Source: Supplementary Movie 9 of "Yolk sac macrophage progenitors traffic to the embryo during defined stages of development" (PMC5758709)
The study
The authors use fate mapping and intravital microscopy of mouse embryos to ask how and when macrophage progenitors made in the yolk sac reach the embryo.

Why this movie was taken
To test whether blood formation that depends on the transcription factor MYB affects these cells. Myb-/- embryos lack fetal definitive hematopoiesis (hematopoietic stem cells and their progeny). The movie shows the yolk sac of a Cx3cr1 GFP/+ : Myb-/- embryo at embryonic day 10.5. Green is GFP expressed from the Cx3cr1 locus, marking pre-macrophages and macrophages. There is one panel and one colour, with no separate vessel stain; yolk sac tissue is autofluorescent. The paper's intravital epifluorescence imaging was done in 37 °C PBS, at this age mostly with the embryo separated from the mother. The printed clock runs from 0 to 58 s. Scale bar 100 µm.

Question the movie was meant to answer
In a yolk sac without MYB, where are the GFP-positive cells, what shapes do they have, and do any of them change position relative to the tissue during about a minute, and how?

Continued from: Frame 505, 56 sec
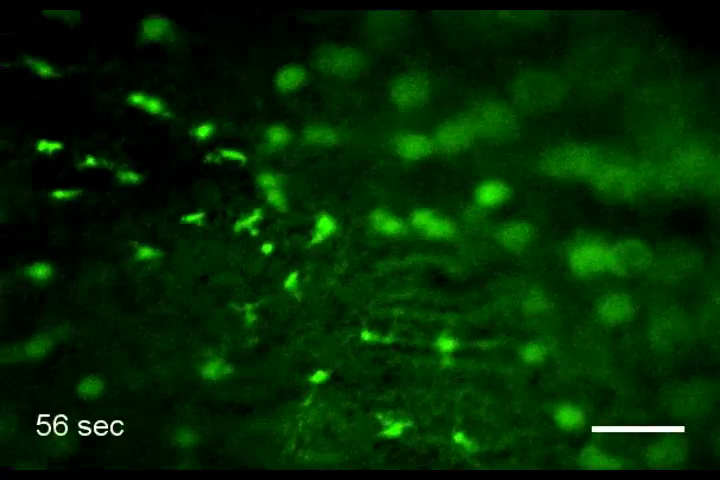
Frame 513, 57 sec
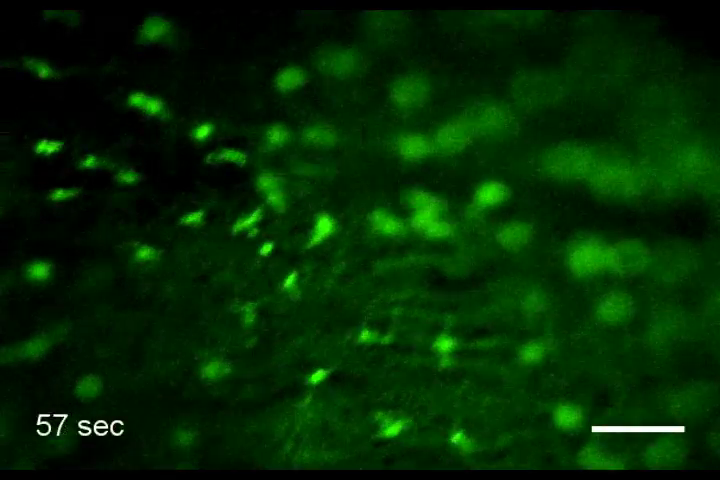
Blood flow probably brings another GFP-positive cell through the dark band between the two rows of defocused residents, where an elongated cell appeared at 51 s. A faint, gently curved streak, very roughly 80–95 µm long, first arches over a resident pair. It then fades, and a compact signal appears against one of the pair by 57 s. One cell slowing between pulses could explain this order, but so could two cells in succession; contact in projection does not show adhesion. A fainter smear farther along the band may be another passing cell.

The residents move together by only about 5 µm and return, the regular sway seen throughout, while transit continues. The branched macrophage's side processes become indistinct as neighbouring outlines soften too, indicating blur rather than retraction.

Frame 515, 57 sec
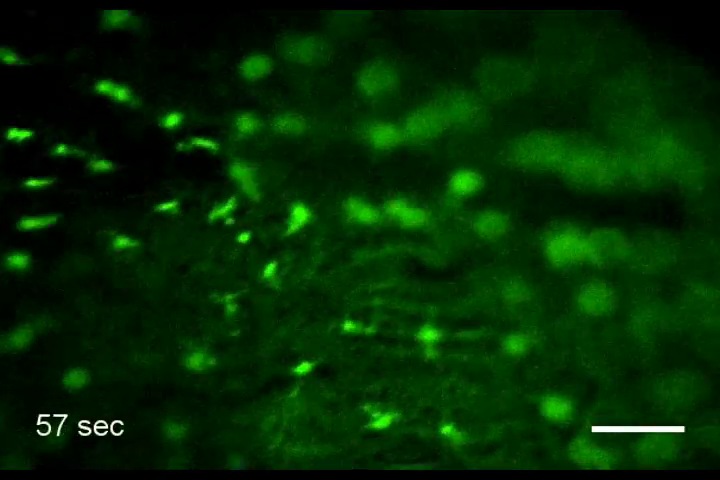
Blood flow probably clears the GFP-positive cell that lay against the resident pair, so that contact was passing overlap or a brief pause rather than lasting adhesion. Within the same clock second, the compact signal is gone and only the two residents remain, still side by side. The fainter smear in the dark band has gone too, as expected if both were cells in transit. Another cell, about 45–55 µm long, appears among the sharply focused residents on the far side of the branched macrophage. Nothing lay there before, even after allowing for tissue movement, so it is probably motion-smeared in the fork's other arm, where a cell passed at 33–34 s; one position gives no speed or direction.

The field also jumps again, carrying residents about 35 µm near the converging rows, just under 30 µm at the branched macrophage and just under 20 µm near the two lower cells. Their order is unchanged, so this shows no crawling; its cause remains undecided between tissue movement and image alignment.

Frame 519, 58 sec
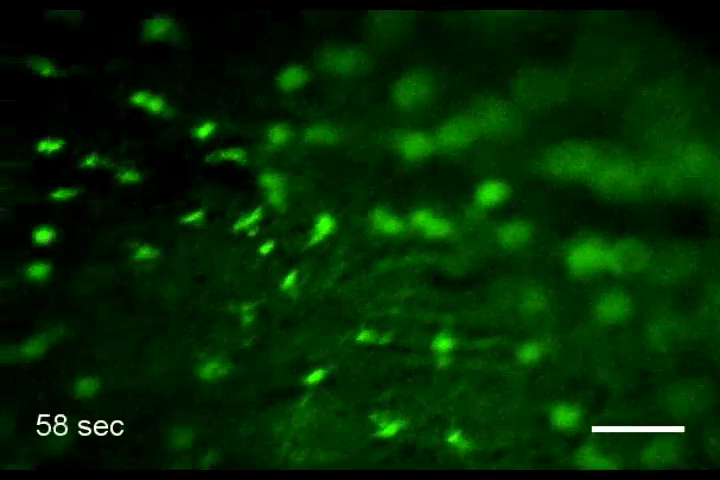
Flow probably slows the GFP-positive cell that appeared among the sharply focused residents at 57 s, and it now sits there as a compact, rounded cell about 20–25 µm across. After allowing for the tissue shift, it lies near one end of the earlier elongated form, on the side away from the branched macrophage. A motion-smeared cell coming nearly to rest would fit this better than active rounding in a fraction of a second, although a second cell replacing the first is possible.

The field returns to its previous position, by about 35 µm near the converging rows and 15–20 µm near the two lower cells, and the residents keep their order. The dark band shows no clear passing cell.

Over the minute, this MYB-deficient yolk sac keeps most macrophage-lineage cells in place while others move far faster than crawling. MYB-dependent hematopoiesis is therefore dispensable for that mobile population, which blood probably carries, though the unstained vessels leave this inferred and the movie shows no cell reaching the embryo.

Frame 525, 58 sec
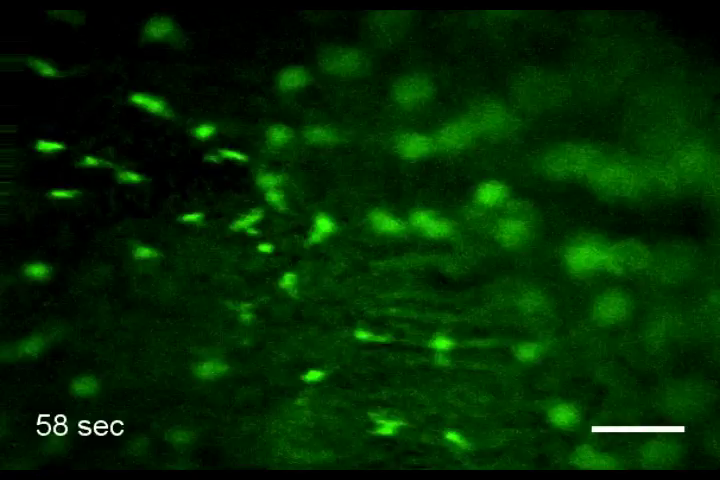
Blood flow probably clears the rounded GFP-positive cell that had just slowed among the sharply focused residents. It vanishes within a fraction of a second while its neighbours stay, so its near-rest was a brief pause rather than arrest or adhesion.

Another compact cell then appears against the defocused resident pair beside the dark band, much where a passing cell lay at 57 s, and it too is soon gone. Two brief visits to nearly the same place suggest a shared, unstained vessel passing the pair. As it goes, a diffuse halo develops around a resident about 100 µm away. This may be the same cell carried onward, at very roughly 300 µm/s, but a different cell or a focus change could also explain it.

The residents shift by only about 5 µm and keep their order, so the large swing has paused. The changed outlines of the branched macrophage and its neighbours probably reflect motion distortion and focus, not process remodelling.

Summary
This E10.5 yolk sac keeps two GFP-positive macrophage-lineage populations without MYB: residents that hold their place and cells that pass through, probably in blood. Branched, elongated and compact residents kept their order from 0 to 58 s. Passing cells came in bursts along a forked route lying in dark bands, probably vessels whose blood absorbs autofluorescence (7, 12–14, 18–27, 31–40, 43–49, 51–58 s). Cells followed across images ran from the arms through the junction into the trunk, at roughly 100–600 µm/s at 52–53 s; the longest streaks (13, 27 s) imply about 0.7–0.8 mm/s. Near the lower residents, cells travelled more slowly and in steps: one at 4–9 s averaging about 80 µm/s, one at 18–29 s mostly at 25–50 µm/s, another at 52–54 s. The lower field swayed by 5–10 µm about once a second, perhaps with the heartbeat. Abrupt jumps of the whole field (27–29, 50–51, 56–58 s) carried all residents together; image alignment is as likely a cause as tissue movement. Apparent process loss was blur or distortion.

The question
The movie answers this partly. GFP-positive cells lie throughout the yolk sac, singly and in small groups. Residents are branched, elongated, tapered or compact (0, 27, 36 s); defocused discs cannot be judged. Most do not move relative to the tissue, even when the field shifts (56, 58 s), and no crawling was detected, though a minute is too short to exclude it. Spacing between the converging rows and lower residents shrank evenly by about 10–15%, so that is not crawling. Some cells clearly move, as compact bodies or smears: the 4–9 s and 18–29 s travellers and the 52–53 s trunk cell are the best tracks. Their speed, stepping and confinement to fixed routes make blood flow the likely carrier, but vessels are unstained. They therefore form without MYB-dependent hematopoiesis; without a matched control, normal numbers or speeds cannot be claimed, and no cell is seen reaching the embryo.

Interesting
Several residents in the converging rows are elongated along the dark arms in which cells pass (27, 36 s), while branched ones lie nearby. They may be aligned along a vessel wall. Confidence is moderate for the shapes, low for the cause. Endothelial staining with three-dimensional imaging, then reduced flow, would test this.

Some passing cells slowed or stopped: one over a dim resident for about a second at 8–9 s, and a defocused one that probably slowed to about 5 µm/s from 40 s and rested against another disc from 49 s to the end. Slack flow or adhesion could explain this. Confidence is low to moderate, since overlap and focus limit the tracks. Fast imaging with labelled red cells and adhesion blockade would separate the two.

Residents blurred one after another along the same line at 40–43 and 51–52 s without a consistent gain of light, probably as an unlabelled body drifted over the membrane at about 130 µm/s. Confidence is moderate. Such passages can mimic rounding or process loss, so transmitted-light imaging alongside GFP would test it.

Passing cells use a fast forked route and slower ones, so vessel calibre may set how long they stay near the endothelium. Confidence is high that speeds differ, low that calibre is why. Vessel dye and high-speed tracking, compared with Myb-competent littermates, would test calibre and any effect of MYB.

